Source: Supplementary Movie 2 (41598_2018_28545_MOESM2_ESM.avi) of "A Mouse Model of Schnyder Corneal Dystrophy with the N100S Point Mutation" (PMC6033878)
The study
The authors used CRISPR/Cas9 to make mice carrying Ubiad1 N100S, matching the human UBIAD1 N102S mutation found in Schnyder corneal dystrophy, an inherited disease with abnormal corneal lipid deposition. They compare corneas of wild-type, heterozygous and homozygous mice.

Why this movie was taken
It is the heterozygote (Ubiad1 N100S/WT) in a set of three, one per genotype. An anaesthetised 6-month-old mouse was scanned with a Heidelberg HRT-II Rostock Cornea Module. There is no dye or fluorescent marker: grey level is light reflected or scattered by the tissue. Single panel. This is a depth scan, not a time-lapse: frames step through the cornea, nominally 2 µm apart, from superficial epithelium through stroma to endothelium. The paper places the stroma at 2.85 to 9.97 s of playback. No scale bar or clock is visible in the frames supplied; brightness may be uneven across the field.

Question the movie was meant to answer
What do the successive layers of a living heterozygous cornea look like in reflected light, and how does reflectivity vary with depth?

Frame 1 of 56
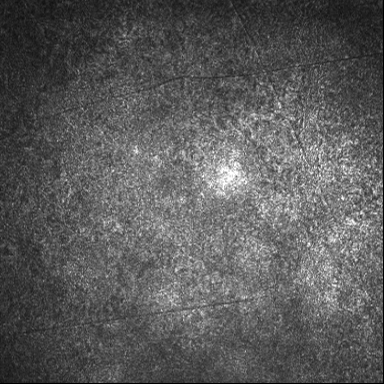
The mouse cornea stays clear through the order of its layers. A stratified epithelium renews itself from basal cells and sheds flat squames into the tear film. Beneath it, keratocytes maintain a stroma of regularly spaced collagen fibrils that scatter little light, and an endothelial monolayer pumps fluid out so that spacing holds. In this heterozygote, one Ubiad1 allele carries N100S. UBIAD1 is a prenyltransferase that makes vitamin K2 (MK-4). Work in cultured cells shows that Schnyder variants stay in the ER and shield HMG-CoA reductase from degradation, favouring cholesterol synthesis. The scan asks whether one mutant copy alters how each layer reflects light, since lipid deposits or altered keratocytes would add scatter.

The scan begins at or near the ocular surface. Reflection here is finely granular, with no resolved polygonal cell borders, nuclei, keratocytes or nerves, so the exact layer is uncertain; the most superficial squames and their tear-film interface are the likeliest source. The brightest patch has no crystalline form and probably reflects near-perpendicular surface or uneven illumination rather than lipid. Several thin dark lines cross the field; they may be slight surface folds from contact with the probe, and nerves are unlikely because corneal nerves normally reflect brightly. Nothing here yet reveals a stromal phenotype.

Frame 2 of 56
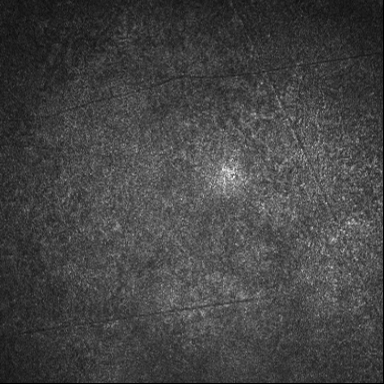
The superficial cornea sends back less light at this step, as expected if focus is leaving the strongly reflecting tear-film interface for more evenly refracting epithelium. This is a change with depth; the cells themselves have not become clearer over time. The bright patch shrinks and dims without moving and leaves no discrete crystal or cell outline, which favours interface reflection over a lipid deposit.

Two long dark lines keep their course, while the oblique one fades at one end and can be followed further at the other. A sloping surface fold crossing the focal plane would do this, so contact folding remains plausible for that line. The two unchanged lines could equally be marks on the contact cap, a possibility the first note left out. No squame borders, nuclei or nerves resolve, so the exact epithelial level is still uncertain and the effect of the N100S allele is untested here.

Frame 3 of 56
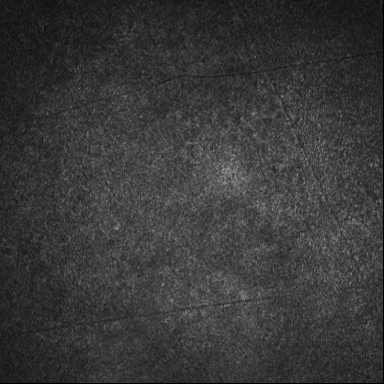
The outer epithelium scatters still less light one nominal 2 µm step deeper, and the bright patch has faded to a diffuse glow at the same place. Continuous fading over three planes fits focus moving away from a reflecting surface, and a compact lipid crystal there becomes less likely still. Low scatter is expected of healthy epithelium: in mammalian corneas generally, abundant soluble proteins such as ALDH3A1 are thought to help even out the refractive index of the cytoplasm. Here, however, defocus could produce the same dimness, so the frame cannot measure epithelial clarity.

The two long dark lines hold their course, and the oblique one is fainter. The lower line may reach slightly further at one end, which a sloping fold or a tilted contact cap would both explain. Cell borders, nuclei and nerves remain unresolved, so neither the epithelial layer nor any effect of N100S can be identified yet.

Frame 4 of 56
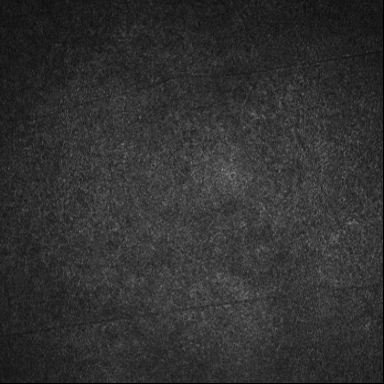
The outer cornea returns slightly less light again, and the lines now lose contrast along with the glow, so lines and glow probably belong to one shallow interface that the focus is leaving. The upper line has faded over much of one end, the oblique one is barely traceable, and the lower one is weaker and interrupted but may continue faintly toward its far end. Such uneven fading suits a tilted or gently folded surface, though out-of-focus marks on the contact cap would fade too.

Only about 6 µm nominally separates this plane from the first. Mouse corneal epithelium is usually several times thicker, so if the scan began at the surface, superficial squames or upper wing cells should lie here. Wing cells often show bright borders in reflectance; none resolve, and the tiny ring-like speckle in the residual glow is too close to the grain to call a nucleus or lipid. The effect of N100S remains untested.

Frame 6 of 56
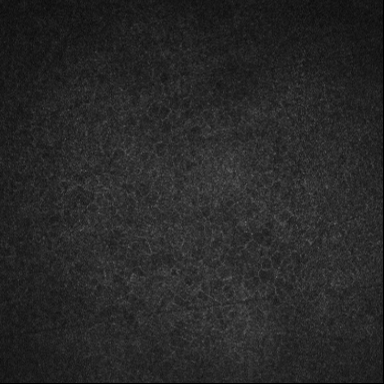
The scan has reached a living cell layer of the epithelium, most likely wing cells, the intermediate cells that basal cells become as they move up and flatten toward the surface. Polygonal cells now meet along thin reflective borders around darker interiors, clearest in scattered groups below the centre; one step earlier no such mosaic could be traced. Assuming the instrument's usual field of about 400 µm, many cells measure roughly 12–20 µm, which fits wing cells better than the smaller basal cells. Their borders probably scatter because folded, desmosome-joined membranes interrupt an otherwise evenly refracting cytoplasm.

The long dark lines have nearly disappeared, though a trace of the lower one persists, supporting a shallower origin and a surface-side start to the scan. The mosaic is patchy, probably because the curved or tilted cornea crosses the focal plane. No nuclei or crystal-like deposits stand out here, but one dim epithelial plane says little about N100S effects in the stroma.

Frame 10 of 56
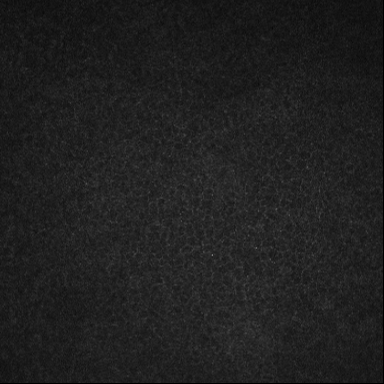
The epithelium now shows its deeper, younger layers, where cells have not yet spread and flattened as they do on the way to the surface. The polygonal mosaic broadens across much of the central field over the first two steps, then its cells become smaller and more tightly packed while overall scatter falls. At the same assumed field width, many here measure roughly 8–11 µm, against 12–20 µm in the previous note. That gradient supports the earlier wing-cell reading and suggests deep wing cells grading into basal cells. The plane lies nominally 18 µm below the first, so basal cells need not be in focus everywhere.

The borders stay thin and continuous in places around dark interiors, as expected of closely joined cells with evenly refracting cytoplasm. A few isolated bright points appear, each in a single plane; they could be intraepithelial nerve endings, small organelles or noise, and do not establish lipid crystals. No subbasal nerves or keratocytes are visible, so the stroma, and any effect of N100S there, still lies ahead.

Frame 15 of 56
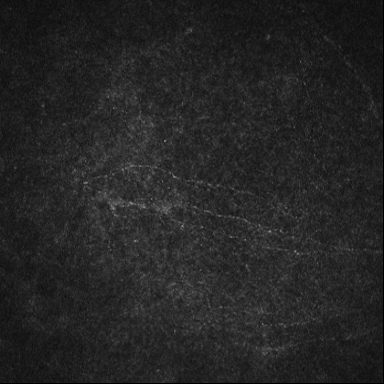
The scan has reached the base of the epithelium, where sensory axons from the trigeminal ganglion run as the subbasal nerve plexus between basal cells and basement membrane. The cell mosaic loses contrast first; faint fibres then emerge toward the field margins, and two steps later thin, branching, roughly parallel axons cross the centre. That staggered entry fits an uneven or tilted nerve layer. The axons look beaded; in other corneas such beads hold clustered mitochondria and vesicles. These nerves drive blinking and tearing and release neuropeptides that support epithelial renewal.

The upper axon stops at the same point in two successive planes, so it may turn up into the epithelium or down toward a stromal perforation site. A hazy, brighter patch surrounds part of the lower nerve; basement membrane or most anterior stroma entering focus is likeliest, though a dendritic cell or early lipid cannot be excluded. No needle-like crystals appear, and without the wild-type scan, nerve density cannot be tied to N100S.

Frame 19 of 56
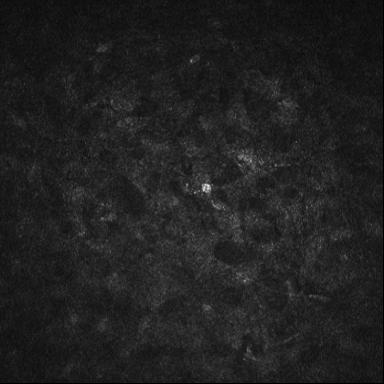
The scan leaves the epithelium and enters the most anterior stroma, where keratocytes lie among collagen lamellae. The fine subbasal axons drop out within about two steps, and an uneven mosaic of hazy patches and dark ovals replaces them; the largest oval spans roughly 35 µm at the assumed field width. At the third step the whole field also slides about 25–30 µm, probably an eye movement, because two bright bodies and one nerve branch reappear displaced together. Part of that step's change is therefore lateral. The patches are probably keratocytes and matrix, while the ovals could be weakly scattering cells or gaps between reflective ones.

The haze around the lower nerve, which I had attributed mainly to basement membrane or stroma, first sharpens into a thicker, forked trunk below the finest axons. It extends too far for a typical dendritic cell, so a stromal nerve feeding the plexus is more likely.

Several small bright bodies share these planes. The strongest, about 10 µm wide, appears over the last two, with a short process nearby in the deeper one. An immune cell or activated keratocyte would fit, and a lipid deposit remains possible. Some short linear reflectors persist too, but none of these features by itself identifies an N100S effect.

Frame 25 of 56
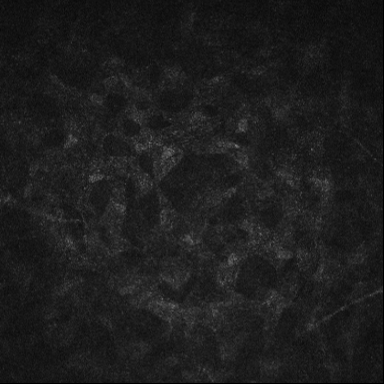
The anterior stroma now resolves into a probable keratocyte network. In mouse corneas generally, these flat cells join through broad processes and maintain the collagen between them. A sharp-edged clear space about 70 µm across opens at the first step among otherwise diffuse patches. By the last two planes, angular, finely grained reflectors surround many such spaces, the largest about 85 µm across at the assumed field width. The reflectors are probably cell bodies and processes and the spaces clear lamellae, so I now favour gaps over weakly scattering cells. Quiescent keratocytes usually scatter only at their nuclei, because their cytoplasm nearly matches the matrix in refractive index (PMC4624349). Visible bodies and arms may therefore mean raised cytoplasmic scatter, from activation, lipid or changed hydration.

The compact bright body persists one more step and then vanishes, leaving two or three dimmer oval bodies nearby for about two planes. That shallow extent suits a small cell, but lipid is not excluded. A straight, thin nerve appears progressively farther toward the margin with depth; it may slope through the stroma, or corneal curvature may shift where it meets the focal plane. No needle-like crystals or broad haze appear, but that does not rule out an N100S effect.

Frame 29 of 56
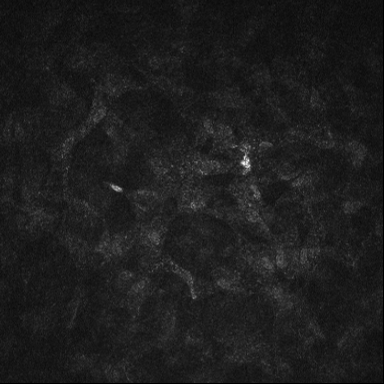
The scan passes from one sheet of the keratocyte network to the next. The large central gap fills with grainy reflectors by the third step, and new gaps open elsewhere, so clear lamellae probably alternate with cells in depth. Some reflectors are now pale ovals about 15 µm long at the assumed field width, likely keratocyte nuclei or perinuclear cytoplasm. Longer curved strands beside the gaps, one grainy and tapering, may be keratocyte processes.

Two much stronger scatterers appear. An irregular body, roughly 10 by 20 µm with granular extensions, enters faintly, then becomes intense and stays so for two planes; a smooth spindle about 12 µm long brightens over those same planes. Resident macrophages, dendritic cells or activated keratocytes could look like this. Lipid-laden cells or small deposits are also possible, and reflectance alone cannot separate them. The wild-type scan in this set also contains compact bright stromal bodies, so their presence alone does not point to N100S.

The nerve segments near the margins drop out, placing them mostly shallower here.

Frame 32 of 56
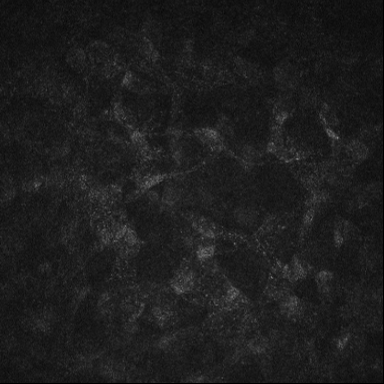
The stroma now shows another level of the keratocyte network, with cell bodies apparently linked by slender processes around clear lamellae. For two steps, one grainy cell frames a pale oval about 12 µm wide, probably its nucleus. In the last step, almost the whole arrangement is replaced. A tapered body sends out a thin strand about 45 µm long, making the cell and strand together about 80 µm at the assumed field width, and dotted strands border the gaps. These are probably keratocyte processes with granular contents, although fine beaded nerve is possible. The first two deeper planes are nearly alike and the third is very different, so eye movement or an uneven focus step may have made depth spacing irregular.

The irregular bright body drops to a faint remnant in one step, whereas the smooth spindle persists for two and then vanishes. Both are therefore local objects, still either cells or small deposits. The intervening lamellae remain dark, with no needle-like crystals or broad haze at this level.

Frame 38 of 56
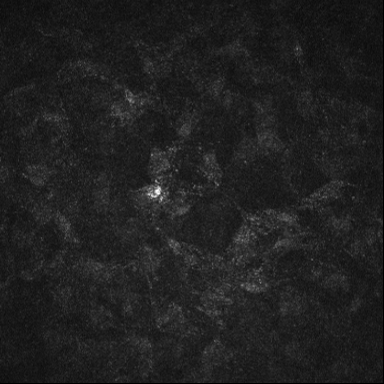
Successive keratocyte sheets continue into the deeper stroma, with some cells carrying over between steps and others being replaced. The tapered cell weakens at the first step, and the dotted strand is lost there too, so it lies in a thin plane. A grainy triangular cell then frames a pale oval, probably its nucleus. Two steps later, a broad curved process joins neighbouring bodies around clear lamellae, supporting the linked-network reading.

Strong scatterers again sit within this network. Near one margin, a smooth spindle about 15 µm long, already faintly present, shines for two planes on the rim of a pale cell between two thin processes, then fades. A clustered granular body beside one gap then lasts two planes. As it fades, a moderately reflective, keratocyte-like body nearer the centre gives way at the same spot to an intense granular core, roughly 13 µm wide with a fainter halo, which persists into the current plane. That overlap makes a reflective keratocyte more plausible here, perhaps activated or lipid-laden, but an adjacent macrophage or small deposit could also produce it. Most intervening matrix still scatters little, without needle-like crystals, so the phenotype remains undecided.

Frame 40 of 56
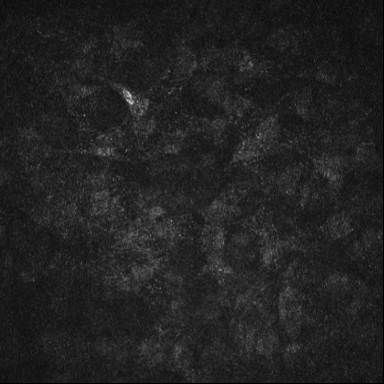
The scan moves through another turnover of keratocyte sheets, and a second reflective body now appears to be part of a cell. Near the edge of a clear gap, a small speck sharpens over two steps into a bright, tapered segment about 18 µm long at the assumed field width. It has a thin process at one end and merges with a grainy, keratocyte-like body at the other. That continuity favours a cell with locally reflective contents over a free deposit. An activated or lipid-laden keratocyte would fit, as would an immune cell pressed against one.

The earlier granular core falls to a pale oval in one step and is gone by the next, so its strong scatter is shallow. A triangular cell gains crisp edges while the broad curved process beside it drops out, and the large gap between them partly fills with grainy reflectors. Intervening matrix stays mostly dark without needle-like crystals. The wild-type scan at comparable depth shows softer, less sharply bounded patches, so the crisp outlines of this keratocyte network deserve as much attention as the isolated reflectors.

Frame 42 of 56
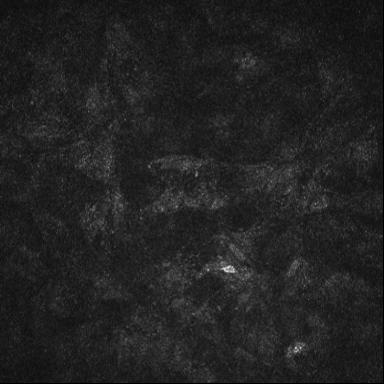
The keratocyte network reorganises again with depth, and its cells now appear to follow straighter paths between lamellae. At the first step the triangular cell drops out and a branched, grainy network outlines rounded clear spaces. At the second, long bands replace most of those arms, and some reflectors end along a straight dark line. Collagen lamellae may guide this alignment, although contact-pressure striae could also make such a line. A smooth rod about 22 µm long at the assumed field width is probably an elongated keratocyte nucleus.

The tapered segment dims before its grainy cell disappears, so its strong scatter is confined to part of that cell's depth. Two other reflectors brighten over both steps: a core about 13 µm long with thin extensions, and a granular cluster near the margin. The core first sits at the foot of a network arm but outlasts it, so a separate immune cell or deposit beneath that arm is as plausible as a reflective keratocyte. Broad haze and needle-like crystals remain absent.

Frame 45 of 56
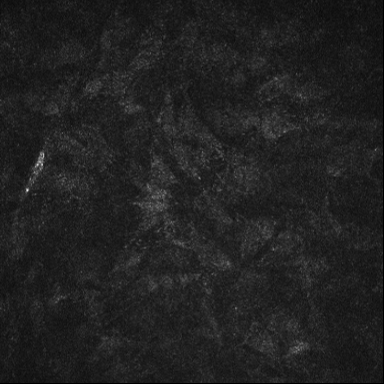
The keratocyte network turns over once more, and its cells now run along different axes. The banded sheet survives one step almost intact, then is replaced nearly everywhere at the next, so the depth step was probably uneven again. Two planes later, faint elongated processes radiate around a grainy central reflector, and oblique dark lines cut between them. Lamellae running in a new direction could steer these cells, though pressure striae would also shift the lines.

The rod-shaped nucleus and the bright core beside it persist together, then vanish in the same step. That shared depth keeps a reflective keratocyte open beside the immune cell or deposit I suggested beneath the arm. The granular cluster near the margin stays bright longer, then fades to a pale patch.

A slender, beaded spindle about 45 µm long at the assumed field width appears near the opposite margin and brightens. An elongated immune cell, keratocyte edge or short nerve segment would fit; one isolated body is not the diffuse crystalline deposition of Schnyder disease.

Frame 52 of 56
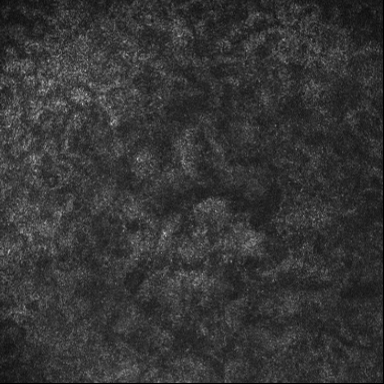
The scan leaves the last clear keratocyte sheets and approaches the back of the cornea, where posterior stroma gives way to Descemet's membrane and the endothelium. For two steps, keratocytes still form a linked network of broad bodies and tapering processes. The beaded spindle peaks at the first step, and a thin extension joins it to a faint, broad cell, which makes a keratocyte edge more likely than a nerve segment, though an adherent immune cell remains possible. A second compact reflector, about 20 µm long at the assumed field width, is brightest over the second and third steps. A forked end and a fainter tapering arm lead from it to a broad body, so it too probably belongs to a cell.

Those outlines then dissolve, and fine mottled scatter spreads from one margin. A dark arc also crosses the mottling near the centre, perhaps a pressure fold in posterior stroma. In the last step the field jumps roughly 50 µm sideways, probably an eye movement, and mottling covers most of it. The earlier oblique entry suits a curved posterior interface. No regular endothelial mosaic resolves, so the layer is uncertain. Diffuse posterior stromal haze linked to N100S is an alternative, but the rise so near the expected end of the stroma favours normal boundary reflection. No needle-like crystals appear.

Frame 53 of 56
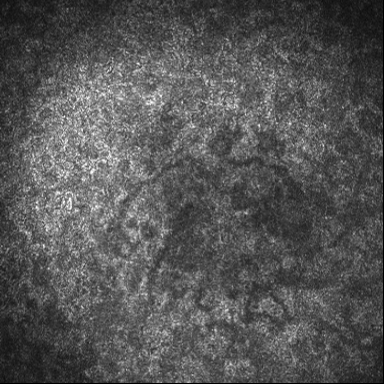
The back of the cornea now reflects much more strongly, probably because focus is reaching the interface where Descemet's membrane carries the endothelium against aqueous humour. In one step, fine-grained scatter strengthens across most of the field, most on the side where mottling was already stronger, and the broad stromal patches largely disappear. The wild-type scan also passes through mottled planes that brighten steadily into its endothelium, so this rise alone gives no reason to invoke N100S haze. It is steeper here, perhaps because a depth step was uneven.

A few incomplete rings, roughly 10–20 µm across at the assumed field width, appear in the brightest area. They could be endothelial borders, since mouse endothelial cells are usually about 20 µm wide, but no continuous mosaic joins them, so speckle is possible. The dark arc of the last few planes now lengthens into thinner curved lines bordering a dimmer central region. Its persistence over several planes supports a pressure fold in the posterior cornea, which would put parts of it out of focus; lost endothelial cells cannot be inferred. No needle-like crystals appear.

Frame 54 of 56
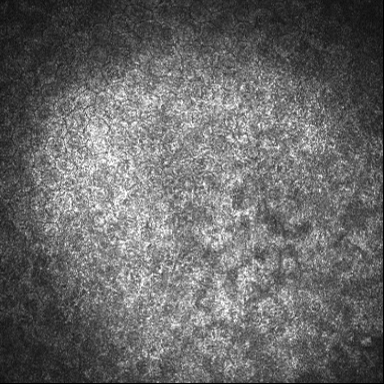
The scan now reaches the corneal endothelium, the monolayer whose ion transport keeps the stroma thin enough to stay clear. Rounded to polygonal cells with thin dark borders and paler interiors appear along the upper margin and the upper flank of the bright zone, many about 20 µm wide at the assumed field width. The broad apical faces probably reflect light back, while the grooves at cell junctions deflect it. This mosaic supports the posterior-interface reading over N100S stromal haze, although speckle still hides borders across the brightest centre.

Scatter also fills most of the dim central region, and its curved dark lines largely vanish, leaving dark patches toward the opposite side. That uneven entry fits a tilted or gently folded posterior surface, with some areas still in Descemet's membrane or posterior stroma, and makes a lasting central loss of endothelial cells less likely. The mosaic is too incomplete to judge cell density or shape, and no needle-like crystals appear.

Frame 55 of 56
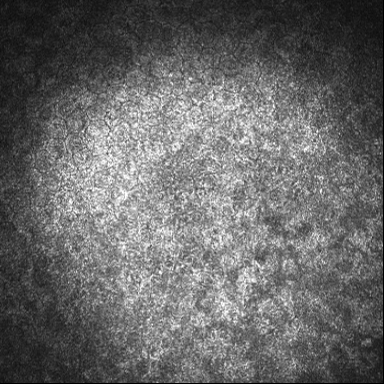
The endothelial monolayer comes into focus over a broader area, and its position shifts as a tilted or curved posterior surface would predict. Cells about 20–25 µm wide at the assumed field width now show dark junctional borders farther into the upper part of the bright zone, where speckle hid most of them one step earlier. Along the outermost upper margin, scatter falls and the mosaic weakens, probably because focus there is passing into aqueous humour, which reflects very little.

Toward the opposite side, the dark patches shrink and soften but no cell borders resolve, so that region may still lie in Descemet's membrane or just in front of the endothelium. This further weakens lasting cell loss as an explanation for the earlier dim centre.

Neighbouring cells in the clearest group look closely joined and broadly similar in size. Too few complete outlines are visible to measure density or shape, so endothelial effects of N100S remain untested.

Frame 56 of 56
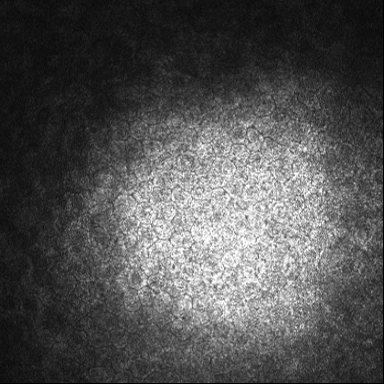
The endothelium now shows as a nearly continuous monolayer across the centre of the cornea, where cells about 18–22 µm wide at the assumed field width meet along thin dark junctions. The cells are closely packed, many of them polygonal, and no obvious acellular gap interrupts the part in focus. Such a joined sheet is what lets pumping keep pace with leakage from the aqueous humour. The wild-type and homozygous scans end on similar mosaics with cells about 22–24 µm wide, too small a difference to interpret from single eyes.

The focal zone has moved on in one step. The upper and adjoining flank regions that showed the mosaic best have gone dark, probably because focus there has passed into aqueous humour. Borders emerge toward the opposite side as its dark patches disappear, which supports the tilted-surface reading and argues against central cell loss.

The scan ends here, nominally 110 µm below its start, plausible for a mouse cornea. This heterozygote showed isolated bright stromal bodies but no needle-like crystals. Bright bodies also occur in the wild type, so they cannot by themselves be assigned to N100S.

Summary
The cornea stays clear because each layer controls its scatter: tightly joined epithelial cells, flat keratocytes whose cytoplasm normally matches the surrounding matrix in refractive index (PMC4624349), ordered collagen, and an endothelium that pumps fluid out. This scan steps through those layers in depth, so differences between frames are spatial.

Frames 1–4 show a probable ocular surface interface fading. Epithelial cells follow in frames 6–10, shrinking from roughly 12–20 to 8–11 µm wide as wing cells probably grade into basal cells. Subbasal axons appear by frame 14, and the anterior stroma replaces them by frame 19. Frames 19–49 show successive keratocyte sheets with isolated strong reflectors. Posterior stroma then gives way to a bright interface, and endothelial cells about 18–25 µm wide resolve in frames 54–56.

The paper's stromal interval, 2.85–9.97 s, fits this sequence if playback runs at about five frames per second, which I infer. Widths assume a 400 µm field; total nominal depth is 110 µm.

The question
This movie largely answers it. The layers are identifiable: epithelium (frames 6–10), nerve plexus (14–16), stroma (about 17–51) and endothelium (54–56). Reflectivity is high near the surface, falls about threefold by deep epithelium, stays low but patchy among keratocytes, and rises again at the endothelium. No needle-like crystals or broad stromal haze were evident, though fine deposits could be missed.

Compact bright bodies interrupt the stroma, especially in frames 28–49, but the wild-type scan has them too, mainly anteriorly. What stands out here is the keratocyte network: bodies and processes form a crisp mesh through most of the stroma, whereas the wild-type and homozygous scans show mostly softer patches. Patch contrast in frames 20–42 averaged about 0.24 of local brightness here, against 0.18 and 0.16. The homozygote instead shows dense bright points in the deep epithelium (about 70–110 per plane in frames 10–17, against 1–24 here and 0–13 in wild type) and a cluster of bright cells just below it.

The profile is qualitative: illumination is uneven, the cornea is tilted, depth steps look irregular (30–31 are nearly one plane), and the field jumps sideways at 17–18 and 51–52. One eye per genotype cannot show what N100S changes.

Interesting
1. Keratocyte bodies and processes reflect visibly here. Activation, lipid or changed hydration could raise cytoplasmic scatter, but the homozygote lacks this, so a simple dose effect of N100S is unlikely and a feature of this one eye is possible. Confidence is high for the appearance, low for the cause. Scanning several eyes per genotype, then staining the same corneas for keratocyte activation and neutral lipid, would test it.

2. Several strong reflectors adjoin or overlap keratocyte-like cells (frames 33–34, 38–40, 45–49). They could be activated or lipid-laden keratocytes, immune cells or small deposits, and their occurrence in wild type makes ordinary resident cells a serious option. I am confident they are local, but unsure of their identity. Blinded counts across genotypes, then lipid, CD45 and keratocyte staining at the same sites, would separate these. In a separate N100S line, about half of homozygotes had corneal opacity at 50 weeks and none had it significantly at 8–12 weeks (PMC6402834), so older heterozygotes should be included.

3. A thicker, forked trunk lies just below the fine axons (frames 15–18), perhaps a stromal nerve feeding the plexus. Confidence is moderate; no perforation site was resolved. β-III tubulin whole mounts could trace the connection, and comparison across genotypes could reveal altered innervation.

